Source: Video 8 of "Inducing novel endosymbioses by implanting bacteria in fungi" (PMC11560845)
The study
The authors use a hollow, sharpened microscope probe (FluidFM) to inject live bacteria into young hyphae of the fungus Rhizopus microsporus, then follow what happens to both partners by microscopy, spore sorting and repeated propagation.

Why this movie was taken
It looks at Mycetohabitans rhizoxinica inside R. microsporus strain NH (CBS 631.82), a strain that naturally carries no endosymbionts. In nature this bacterium lives in the cytosol of other strains, such as EH, which was filmed for comparison. Single panel: bright-field in grey shows the hyphae and their contents; green is cytosolic GFP made by the bacteria from a plasmid, in a single z-section, so bacteria outside that plane are not seen. Frames are 7 s apart, 100 frames; the printed clock (hh:mm:ss) runs from 00:00:00 to 00:11:33. Scale bar 10 µm. The time since injection is not stated.

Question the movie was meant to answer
Do the bacteria change position inside the hyphae of this strain, and if so, how does that compare with any motion of the surrounding cell contents?

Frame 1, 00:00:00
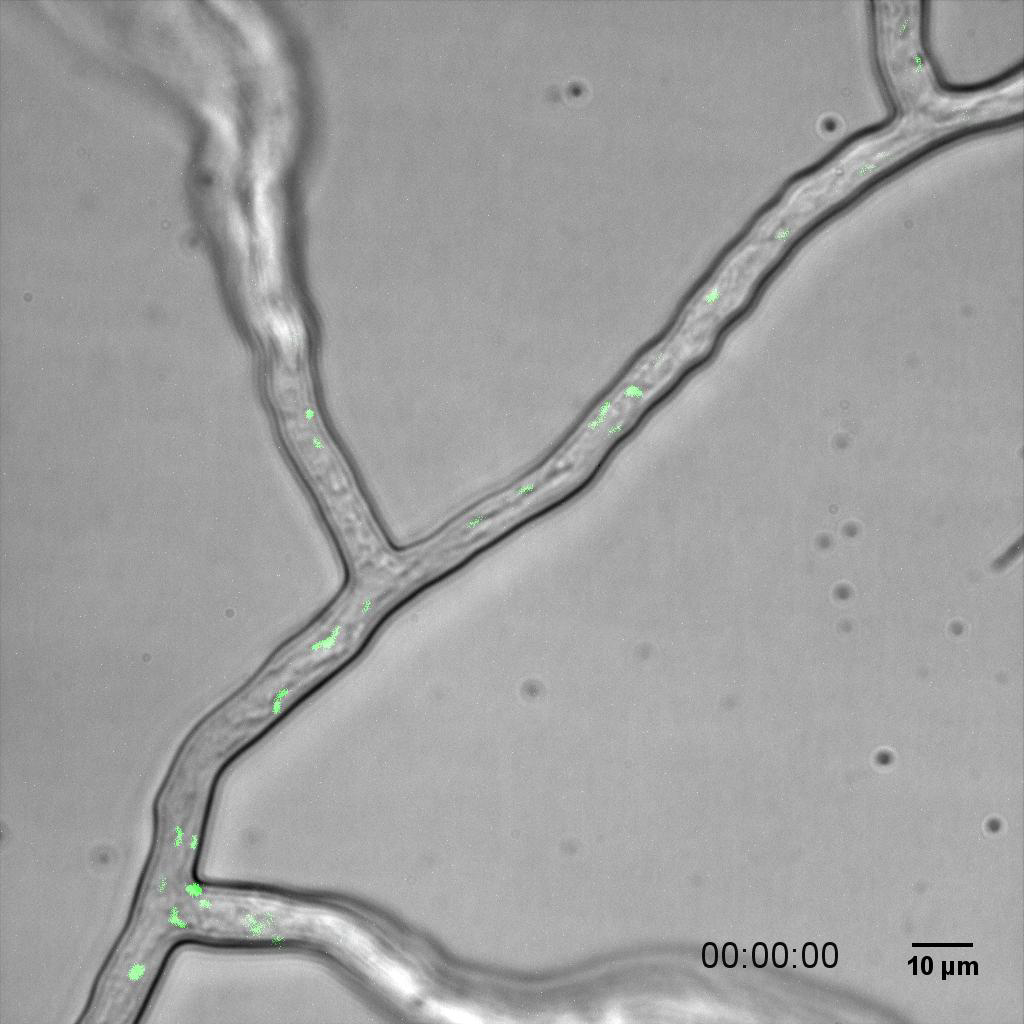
The system is one fungal cytoplasm shared with bacteria. *Rhizopus* hyphae are largely coenocytic: few septa interrupt the tube, so nuclei, organelles and vesicles can travel far, carried by pressure-driven bulk flow or by motors on microtubules and actin. In its natural hosts, *M. rhizoxinica* lives free in this cytosol, makes antimitotic compounds that the host processes into rhizoxin [PMC4166002], and reaches the next generation by entering spores. Strain NH has no resident symbiont, so the movie asks whether an introduced bacterium is carried by the host's streaming, moves independently of it, or stays put. Being carried could matter for spread through the mycelium and eventually into spores.

At this moment the bacteria are already dispersed: GFP marks single cells and small groups, roughly 2–6 µm long, along the main hypha and inside its side branches, with several near the lower branch point. Several lie lengthwise along the hypha, as rods in a narrow or flowing channel might. The hypha looks intact, with continuous walls, granular contents and no obvious septum in the focused stretch, so the compartments appear connected. The bacteria have probably spread by transport, growth or both, but a single frame cannot show motion. Fainter cells may lie partly outside the optical section, so this is a minimum count.

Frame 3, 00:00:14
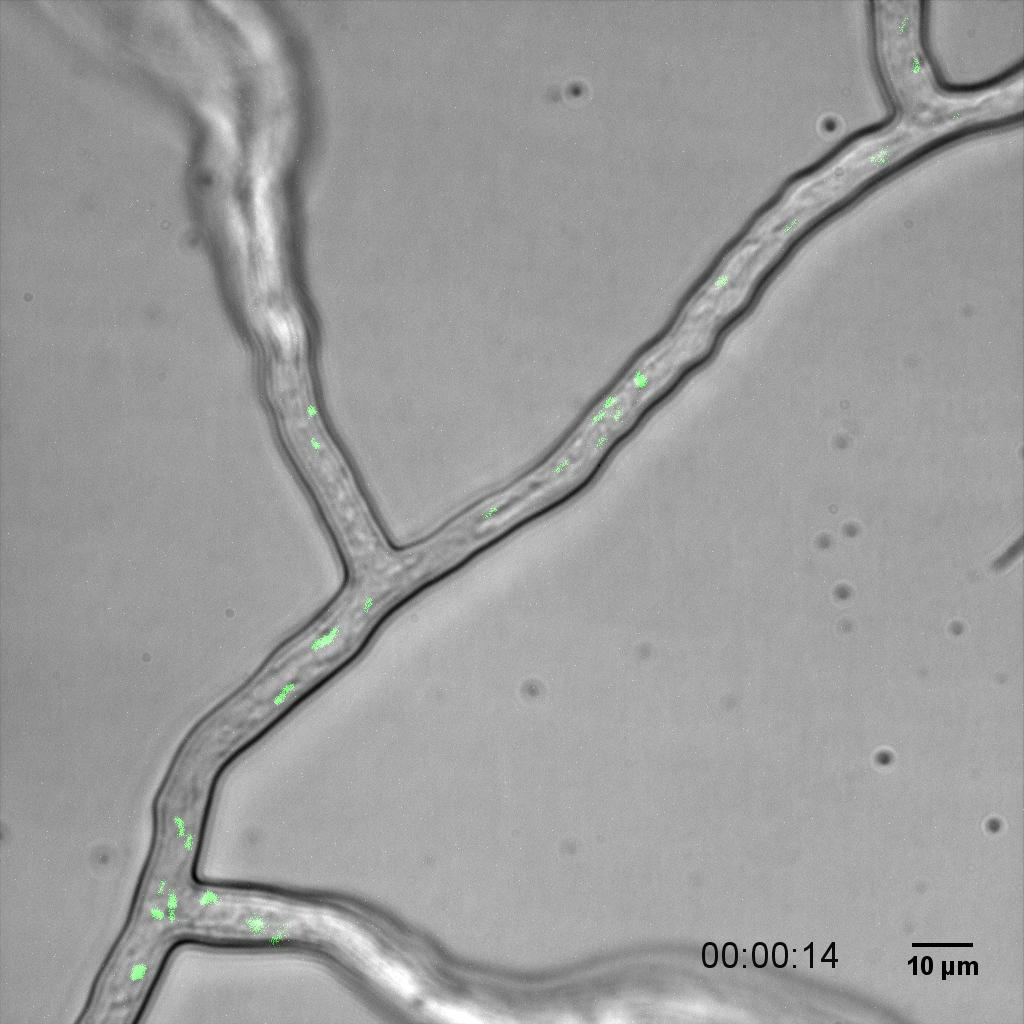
Most bacteria beyond the upper branch point step away from it faster than the cytoplasm around them creeps, while those just below it mostly hold their places. Several well-separated cells in the far stretch shift by about 2–3 µm in 14 s (roughly 0.15–0.2 µm/s). Granules and streaks in parts of the same tube move the same way, but only at about 0.05–0.09 µm/s, so passive carriage in drifting cytoplasm can account for part of this shift and something else must add to it. In the cluster partway along, motion is mixed: one cell slips back about 3 µm as others advance, which a single bulk flow cannot do. Motor-driven transport, narrow local streams or bacterial motility could.

The long bacterium or pair just below the branch point, the cell deep in the lower hypha and the two in the upper side branch barely move. The granules just below the branch are almost still too (about 0.01 µm/s), so these cells need not be tethered; there is simply little flow to carry them. At the lower junction the bacteria shuffle and turn over a few micrometres without a common direction, so there is no sign of rapid streaming through the whole network.

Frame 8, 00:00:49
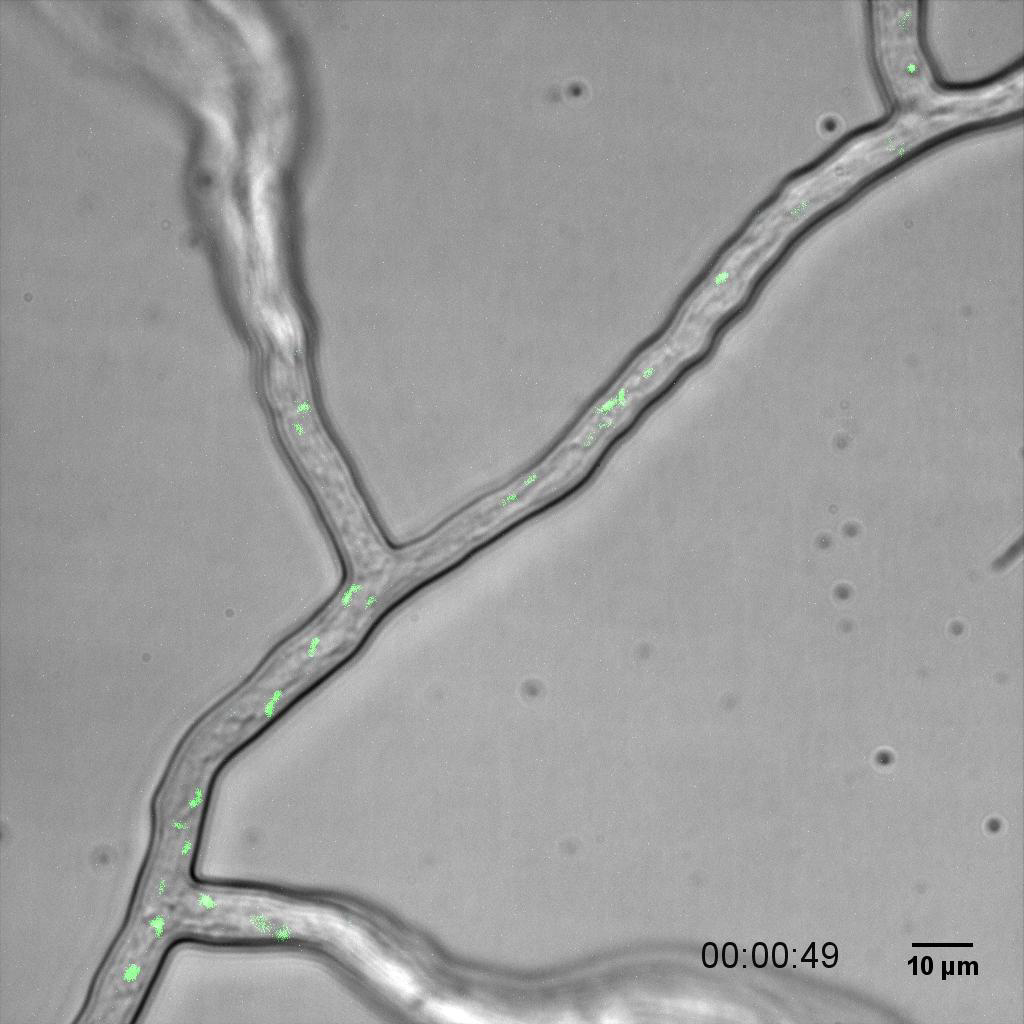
Individual bacteria now run and reverse against a slow forward creep of the cytoplasm. The long object just below the upper branch point resolves into two rods. They first lie side by side, then one moves about 5 µm toward the branch in a single 7 s step (roughly 0.7 µm/s) and nearly stops there. Meanwhile its partner and the next rod slip about 2 µm the opposite way, and a small cell at the branch holds still. The pair may be recently divided sisters, but no division is visible.

Beyond the branch, one bright rod apparently drops back about 11 µm in one step (about 1.6 µm/s, if it is the same cell) and then turns forward again. Start-stop, two-way motion of this kind fits attachment to motor-moved organelles. Swimming is less likely, because type strains were found nonmotile in culture, although the species description had reported motility [PMC3022634].

The drift persists beneath these runs. Two cells far along the hypha advance about 3 µm in 35 s (near 0.09 µm/s), close to or slightly above the granules around them (about 0.05–0.08 µm/s over much of that stretch), while one well-isolated cell stays within about 1 µm. Carriage by cytoplasm is therefore real but uneven. Bacteria above the lower junction also shift several micrometres away from it.

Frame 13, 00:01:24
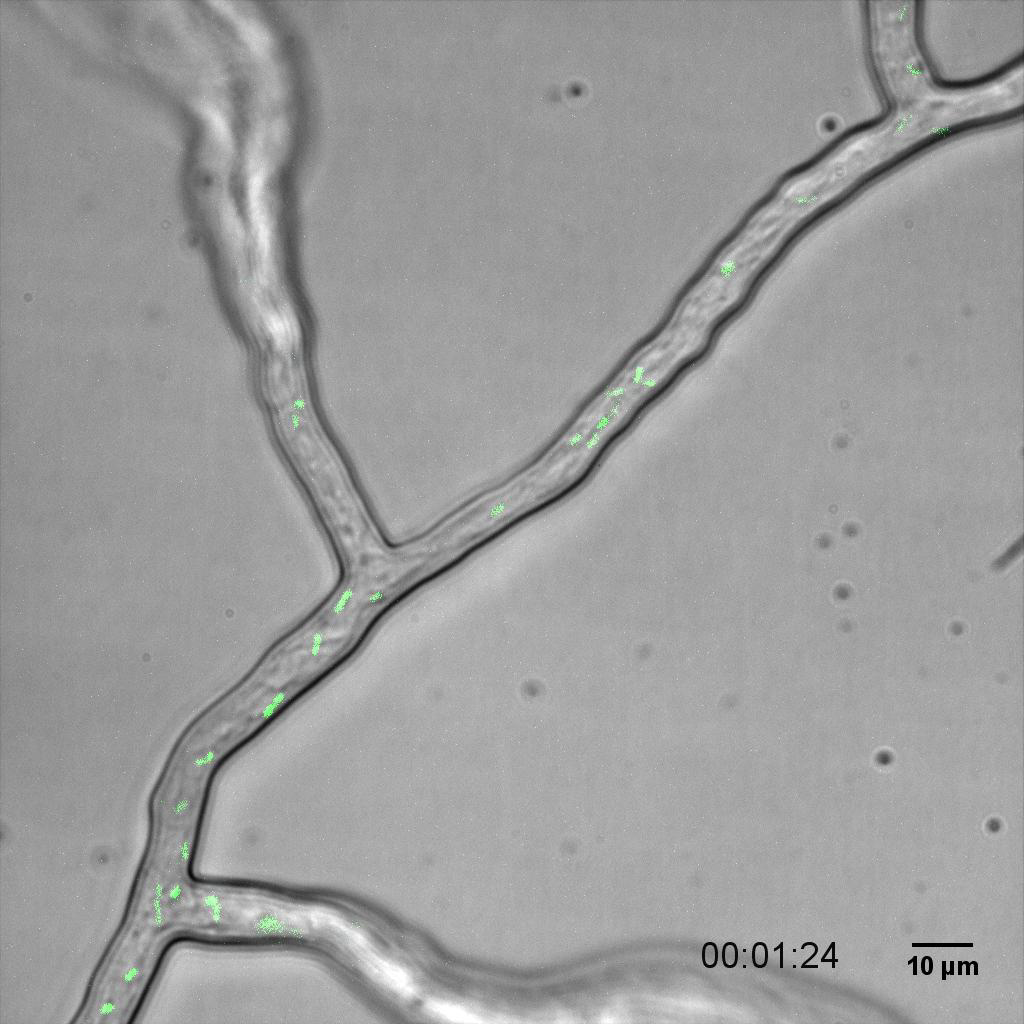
Fast local transport in both directions continues within one slowly drifting cytoplasm. Between the upper branch point and the cluster farther along the main hypha, two rods come close together and then part. One advances about 5 µm to join the cluster, while the other moves back toward the branch by roughly 10 µm in about 20 s (near 0.5 µm/s), assuming their identities are followed correctly through the close approach. A single pressure-driven flow could not produce this; opposing lanes, motor-moved organelles that drag bacteria along, or bacterial motility could.

Elsewhere, a cell above the lower junction travels about 7 µm toward the upper branch, its steps shortening as it goes, whereas the three larger rods just below that branch and the pair in its side branch shift only 1–2 µm. The granules around those rods creep at only about 0.02 µm/s, so little shift is expected there. The isolated cell beyond the cluster advances about 2 µm in 35 s (0.06 µm/s), and the granules around it move at almost the same speed (about 0.05 µm/s). This bacterium is therefore probably being carried with the host contents, whereas the runs are too fast and too opposed for that.

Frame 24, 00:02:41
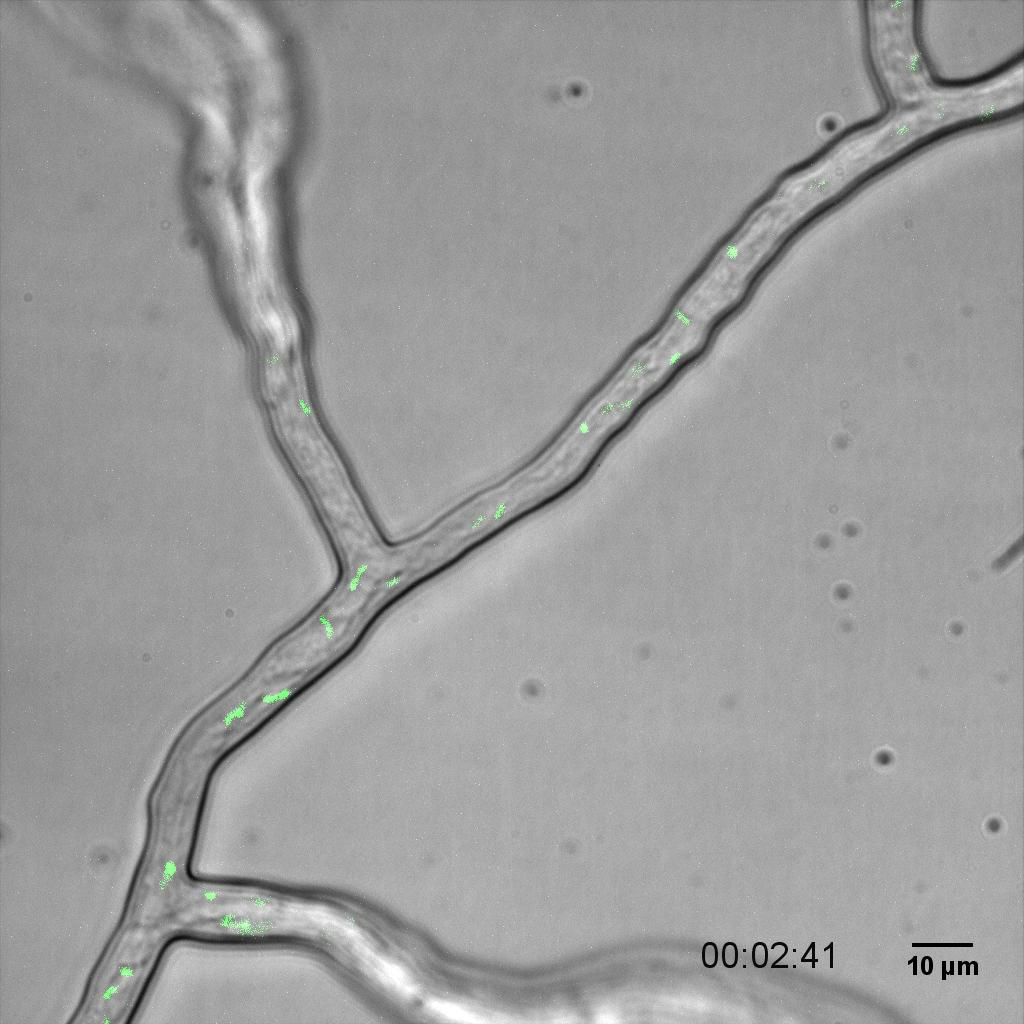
The bacteria still move as individuals, but a slow net displacement away from the lower junction underlies their back-and-forth motion. Two rods gather beside the large rod midway between the branches: one covers roughly 21 µm in three successive 7 s steps (about 1 µm/s), stops alongside it for several frames, then appears to slip back toward its follower. A steady long run of this speed, far above the local granule drift of 0.02–0.03 µm/s, fits motor-driven pulling better than bulk flow. The stretch it crossed is left without in-plane bacteria. The large rod slips back about 3 µm in one step and then recovers, ending about 1 µm forward, little less than the slow granules there would carry it. The rods nearest the upper branch advance 3–5 µm, and one turns partly across the hypha, so it is not rigidly held lengthwise.

Beyond that branch, the cluster loosens and spreads along the tube, while the isolated cell creeps about 3 µm in 77 s, matching the granules beside it (0.03–0.04 µm/s). A rod nearby goes forward nearly 10 µm and returns, if it is the same cell. Carriage by the drifting cytoplasm plus intermittent local transport fits this best; bacterial motility remains possible. The regrouping does not show adhesion or division.

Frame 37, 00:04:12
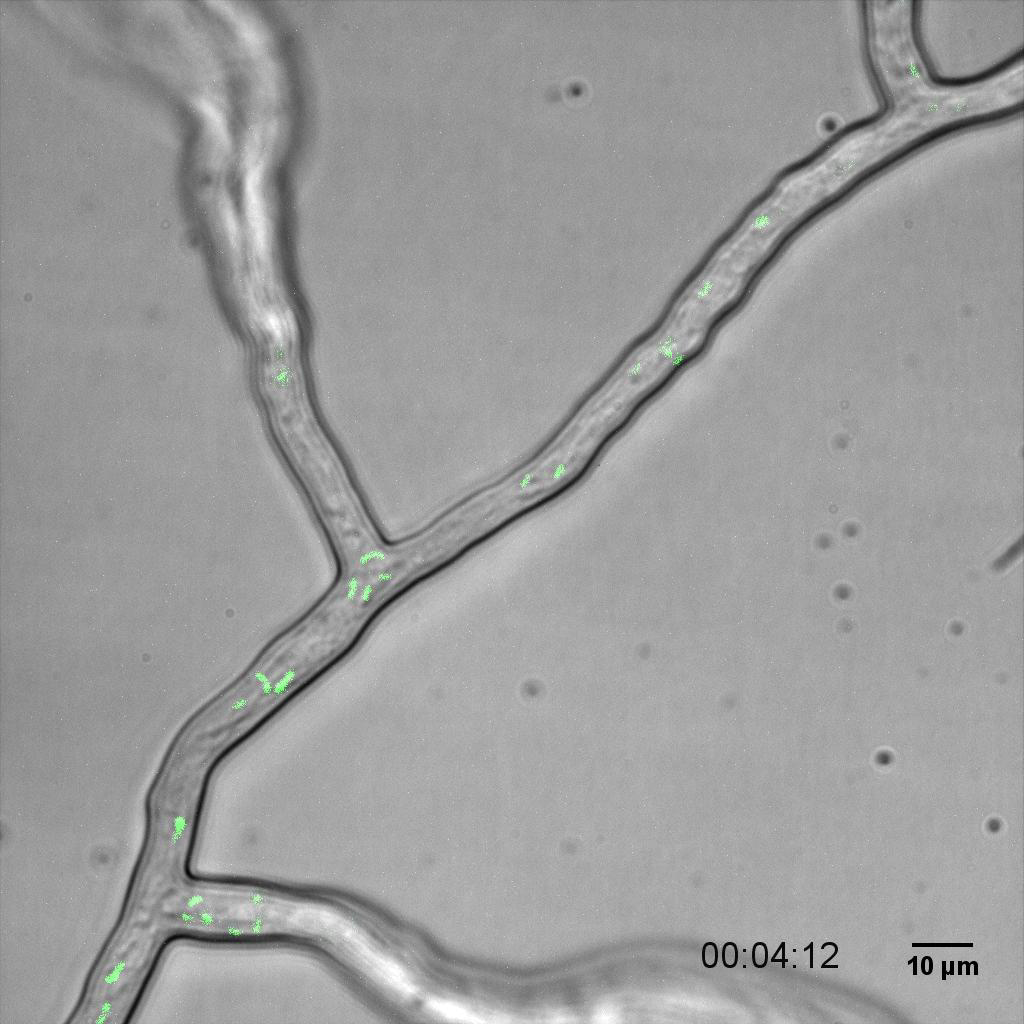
A slow forward drift of the shared cytoplasm underlies much of the bacterial movement, with faster individual excursions on top. The rod just above the lower junction, the one approaching the upper branch and the isolated cell far beyond it each advance about 7 µm in 91 s (near 0.08 µm/s). Granules along the hypha creep the same way, at about 0.04–0.06 µm/s near the lower junction and in much of the stretch beyond the upper branch, so bulk flow, perhaps drawn toward growing tips outside the field, can explain most of the displacement there. Just below the upper branch the granules move at only about 0.01–0.03 µm/s, yet the rod there keeps up with the others, so it probably receives an extra forward pull.

The bacterial drift is not uniform. The large rod midway moves only about 3 µm, close to what the slow granules around it would give, while two overlapping rods behind it come apart, one catching up with it; division need not be involved. At the upper branch, a rod that has just appeared in the plane runs back about 7 µm in one 7 s step (near 1 µm/s), holds, then reverses, so local transport or bacterial motility also acts. Four bacteria now gather there, and one turns across the hypha, perhaps because flow slows or divides at the wider junction.

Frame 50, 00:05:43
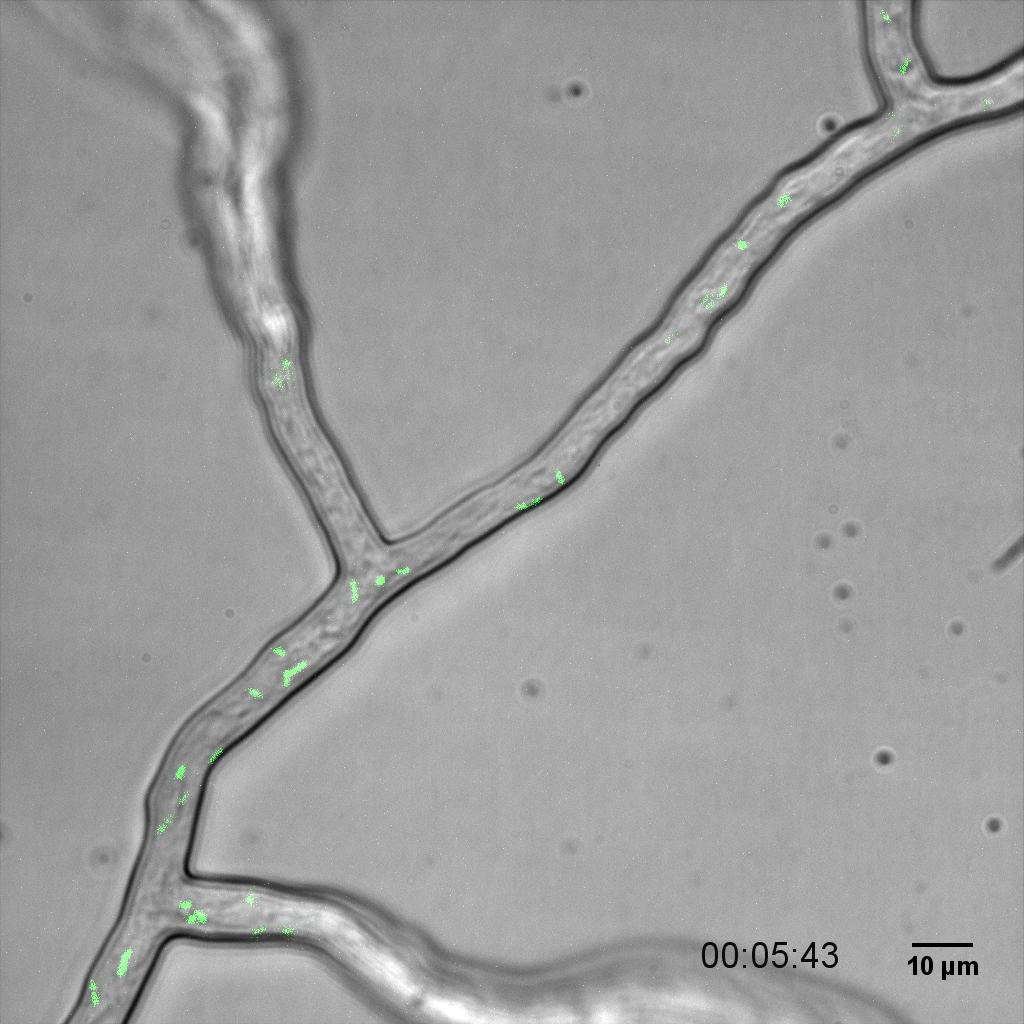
The slow forward drift continues, but fast runs in opposite directions now pass through the upper branch within seconds of each other. One rod leaves for the far hypha, covering roughly 15 µm in 14 s (about 1.1 µm/s), caught partway along the wall, then slows and creeps on. As it stops, another rod apparently comes the other way along the same wall, covers some 18 µm back through the branch in 14 s (near 1.2 µm/s), and halts beside the large midway rod. Granules creep at most 0.06 µm/s here, so neither run is bulk flow. Two-way traffic this fast fits opposite-polarity motors pulling bacteria or the organelles they are attached to; bacterial motility is not excluded. A neighbour lying across the hypha stays put and two others move about 3 µm.

Beyond the branch, the isolated cell advances about 5 µm in 91 s, like the granules around it, while the one behind it covers nearly 10 µm and closes the gap, so even slow carriage differs between bacteria.

Above the lower junction, two aligned rods separate as the front one advances about 9 µm, much of it in one short burst. The large midway rod moves only 2–3 µm, which fits the slow granule drift in that stretch.

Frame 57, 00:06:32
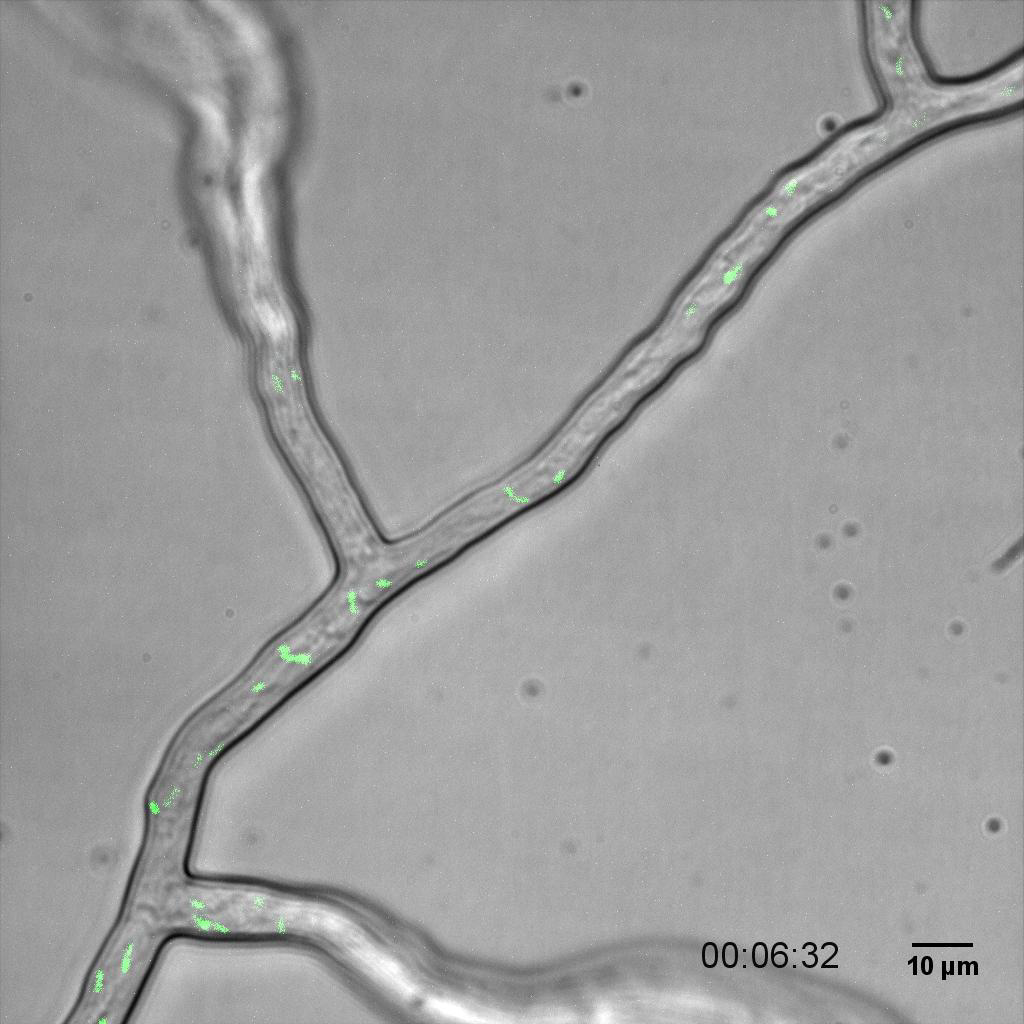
The slow forward drift persists beyond the upper branch but does not carry every bacterium. There, four cells advance roughly 2.5–7 µm in 49 s (about 0.05–0.15 µm/s), and the follower again gains on the leading isolated cell. Nearer the branch, one cell against the wall barely moves, while the rod that had been creeping along the wall swings across the hypha with a slight net retreat. Slower flow or stiffer cytoplasm near the wall probably contributes.

Above the lower junction, a rod holds still for about 40 s, then apparently jumps 7–8 µm back toward the junction in one 7 s step (about 1 µm/s), if it is the same cell. A faint neighbour shifts far less, so a sudden flow reversal across the tube is unlikely; local motor-driven transport or bacterial motility fits better.

Midway, the large rod meets a smaller one and forms a bent pair; contact or overlap, not attachment or growth, is all this shows. In the lower side branch, several cells creep only 1–3 µm inward.

